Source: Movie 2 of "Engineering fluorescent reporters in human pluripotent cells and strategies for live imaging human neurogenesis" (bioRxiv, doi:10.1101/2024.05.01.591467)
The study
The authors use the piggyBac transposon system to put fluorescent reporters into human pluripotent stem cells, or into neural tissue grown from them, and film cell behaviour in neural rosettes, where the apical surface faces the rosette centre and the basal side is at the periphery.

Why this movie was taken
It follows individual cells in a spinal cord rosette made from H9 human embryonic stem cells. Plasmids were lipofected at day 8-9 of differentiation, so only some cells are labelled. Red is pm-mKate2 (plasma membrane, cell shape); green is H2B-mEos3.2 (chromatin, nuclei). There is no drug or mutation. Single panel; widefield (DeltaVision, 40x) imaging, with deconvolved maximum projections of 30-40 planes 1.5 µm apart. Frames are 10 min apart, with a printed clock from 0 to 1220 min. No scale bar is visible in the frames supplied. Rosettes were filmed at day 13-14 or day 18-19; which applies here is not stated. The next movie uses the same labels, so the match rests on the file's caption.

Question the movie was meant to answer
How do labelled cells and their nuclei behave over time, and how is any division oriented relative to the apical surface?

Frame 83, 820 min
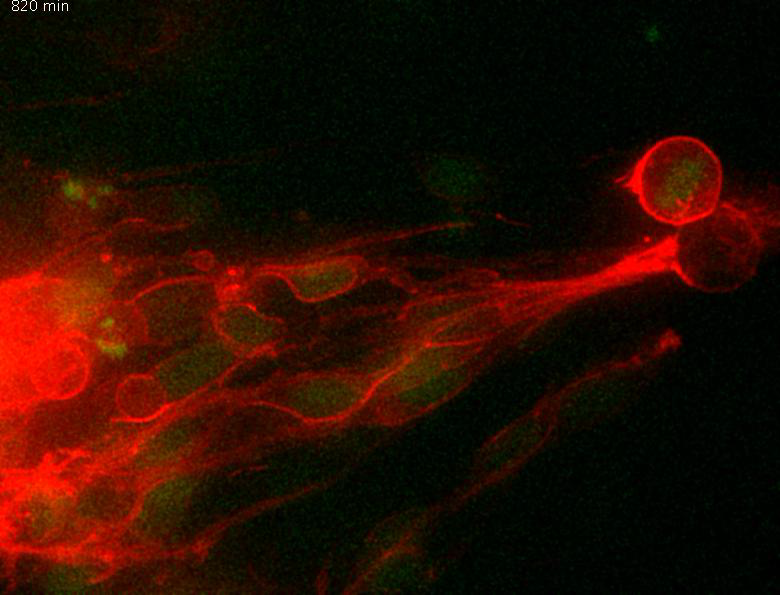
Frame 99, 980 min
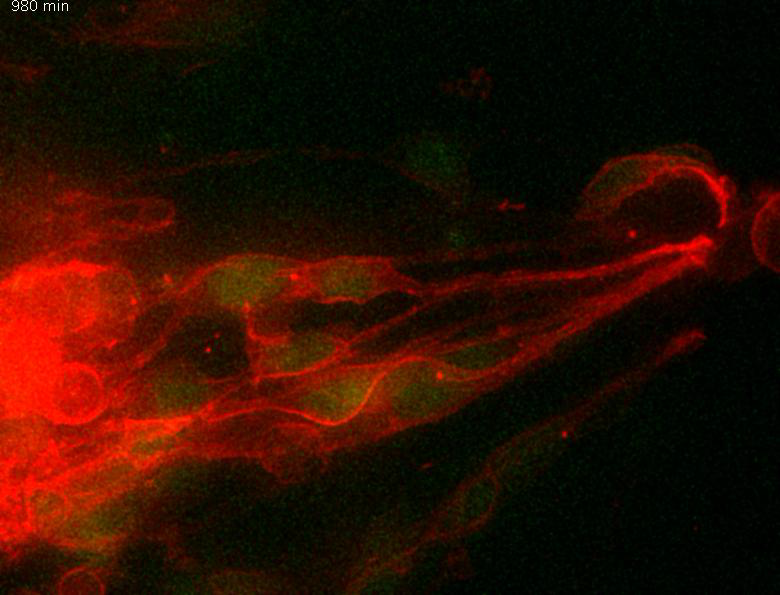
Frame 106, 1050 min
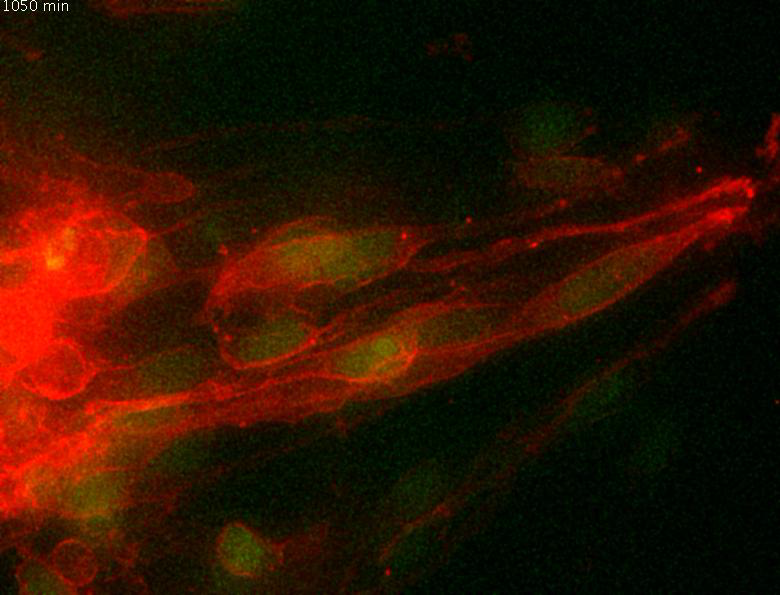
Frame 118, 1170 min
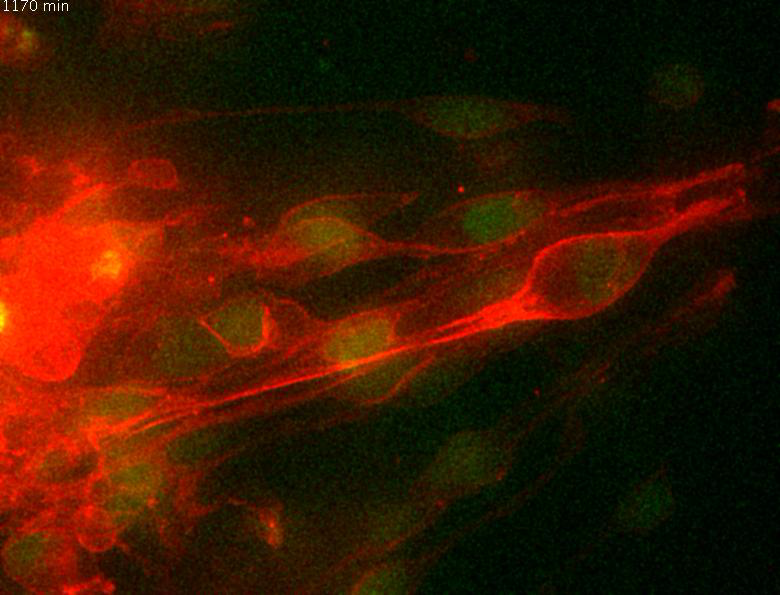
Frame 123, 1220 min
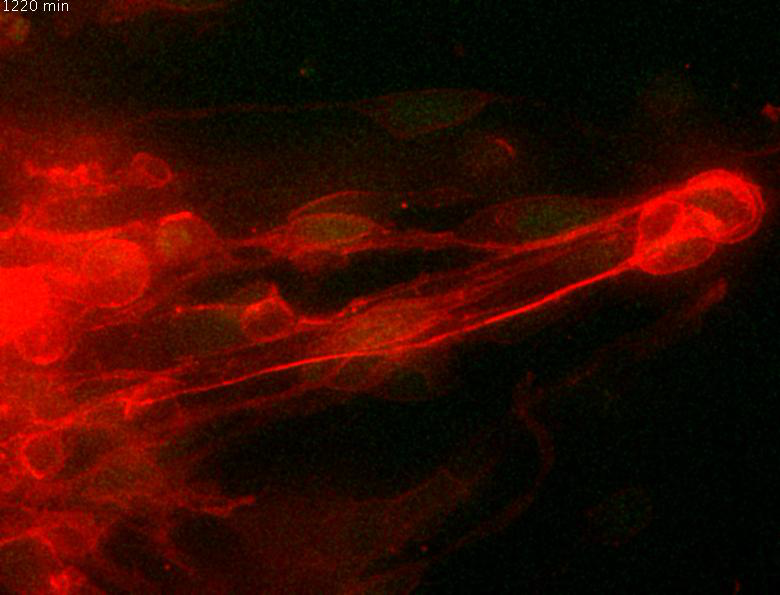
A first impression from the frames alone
Spindle axis appears to turn by tens of degrees between metaphase plate and separated chromatin sets. Seen, as recorded in the notes: the plate at 1200 min lies within about 20° of the basal process, which predicts a near-planar division. At 1210 min the sets are separated along a line about 20° from the process, leaving one daughter apical and one basal. The apical H2B bar lies across the separation line, so the spindle itself seems to have turned by some 45° in one interval. In the fan-edge cell at 830-840 min plate and anaphase agree. Established: progenitor spindles usually rotate before anaphase and then hold their orientation. Inference: late turning, perhaps as the apical stalk is drawn in or under crowding, could set a tilted outcome. Tilt in the maximum projection, or whole-cell rotation, could mimic it.

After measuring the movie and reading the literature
Dividing cell's spindle turns before it splits
In one of three measurable divisions of human spinal cord progenitors, the chromosome plate and the later split between daughters differ by about 41-50 degrees across one 10-minute step, a real turn of the division axis, of a kind already well known in neural progenitors.

What cannot be shown comes first. With 10 min frames and no z-stack, this movie cannot tell whether the turn came before or after anaphase onset, or what drove it. 'Late turning sets the outcome' is untested.

What is seen: one of three measurable divisions turns by more than 40° between plate and separated chromosomes. The last progenitor of the main bundle rounds up below the endfeet with its basal process intact. At 1200 min it has a tight plate within 3° of horizontal in the image, about 17° from the process, which predicts side-by-side daughters. At 1210 min it is deeply furrowed, with one set apical and one basal, joined by a line about 22° from the process. The turn is 41-46° from the apical bar and 46-50° from the separation line, apart from one setting where the dim basal set fragmented and gave about 57°. The other two divisions turn by 1° and 23°; the second is the cell the first reader took as steady. So the cells spread from 1 to 50°, and three are too few to call one an outlier.

Artefacts explain it poorly. The plate is narrow, so if it is a full disc it leans little through depth and the turn in space is at least 39°. The process and tissue turn by about 1° or less between these frames. One result goes against a pure spindle turn: in the preceding interval the cortex pattern fits a 10° shift while chromatin turns 20°, though half that profile is saturated. The cortex test cannot cross the furrowing interval.

Ordinary metaphase rotation remains the likeliest reading, at about 60%. This cell's chromatin axis had changed in every measured interval since rounding. Against this, little metaphase was left after 1200 min, so rotation in anaphase or telophase keeps about 27%.

The source paper appears to print this cell as Figure 3E, its horizontal cleavage example, matched by eye. Plate and dashed cleavage line visibly differ, and the text passages searched do not comment. Methods assess orientation from the metaphase plate. In this one cell the choice of frame could change the class; whether it affects their counts is untested.

The nearest opened paper tracks plate orientation in human cortical progenitors up to anaphase. Fly discs give the same caution about metaphase angles, and mouse epidermis reorients in telophase. What is left as new is a single spinal cord example. My judgement: a real turn, a new case of a known kind, and a modest caution about scoring from one plate.

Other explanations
1) Rotation during anaphase or telophase (about 27%). For: deep furrow and 59 px separation by 1210 min; known in mouse epidermis. Against: in f15 (1 cell) both sets keep the plate's axis.
2) Cell body or cortex turning with the spindle (about 8%). For: between f120 and f121 the red cortex profile matches best at about 10° rotation, while chromatin turned 20°; about half the profile points are saturated. Against: process angle and entry stay fixed between f121 and f122. The same cortex test cannot be run across f121-122 because the cell has furrowed.
3) Projection of a tilted plate (about 5%). Against: the plate is narrow; minimum 3D turn is 39°. The bound assumes a full disc; no z-stack is available to check it.
4) Pull from the apical stalk, or crowding: possible causes, not tested.

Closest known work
Nearest: PMC5110243 (opened). Human fetal and organoid cortical apical progenitors at about 1.1 min, plate orientation tracked from plate formation to anaphase with the maximal range per cell. Same: human apical progenitors, plate orientation varying before anaphase. Left as new: only one example in a human spinal cord rosette; its numeric range was not in the text I read, so I cannot say 41-50° lies inside it.
PMC12179144 (opened): spindle rotation rate in human cerebral organoids, 5 min, increased by Hedgehog activation.
PMC4958339 (opened): fly wing disc; metaphase spindle angles not reliable predictors until anaphase. Same lesson, different tissue.
PMC6959978 (opened): mouse epidermis; oblique anaphases reorient in telophase. It cites Geldmacher-Voss 2003 and Haydar 2003 (not opened) for neuroepithelial spindles rotating in metaphase.
PMC5109238 (opened): metaphase spindle rotation in HeLa cells.

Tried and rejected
Projection tilt: unlikely under the disc bound. Field rotation: rejected (1°). Swing of cell with its process: not supported (19.6 to 20.1°), but cortex turning past a fixed process is not excluded, since a 10° cortex shift fits f120-121. The 830-840 min cell as a steady contrast: rejected (23° turn). f120 process angle 33° (15 of 19 points): not used. Basal-set axis at high threshold (+0.8, +4.5°): a fragment, reported but not used. f123 axes: too dim (bootstrap error 17-29°). A first registration attempt failed on a software argument and was redone.

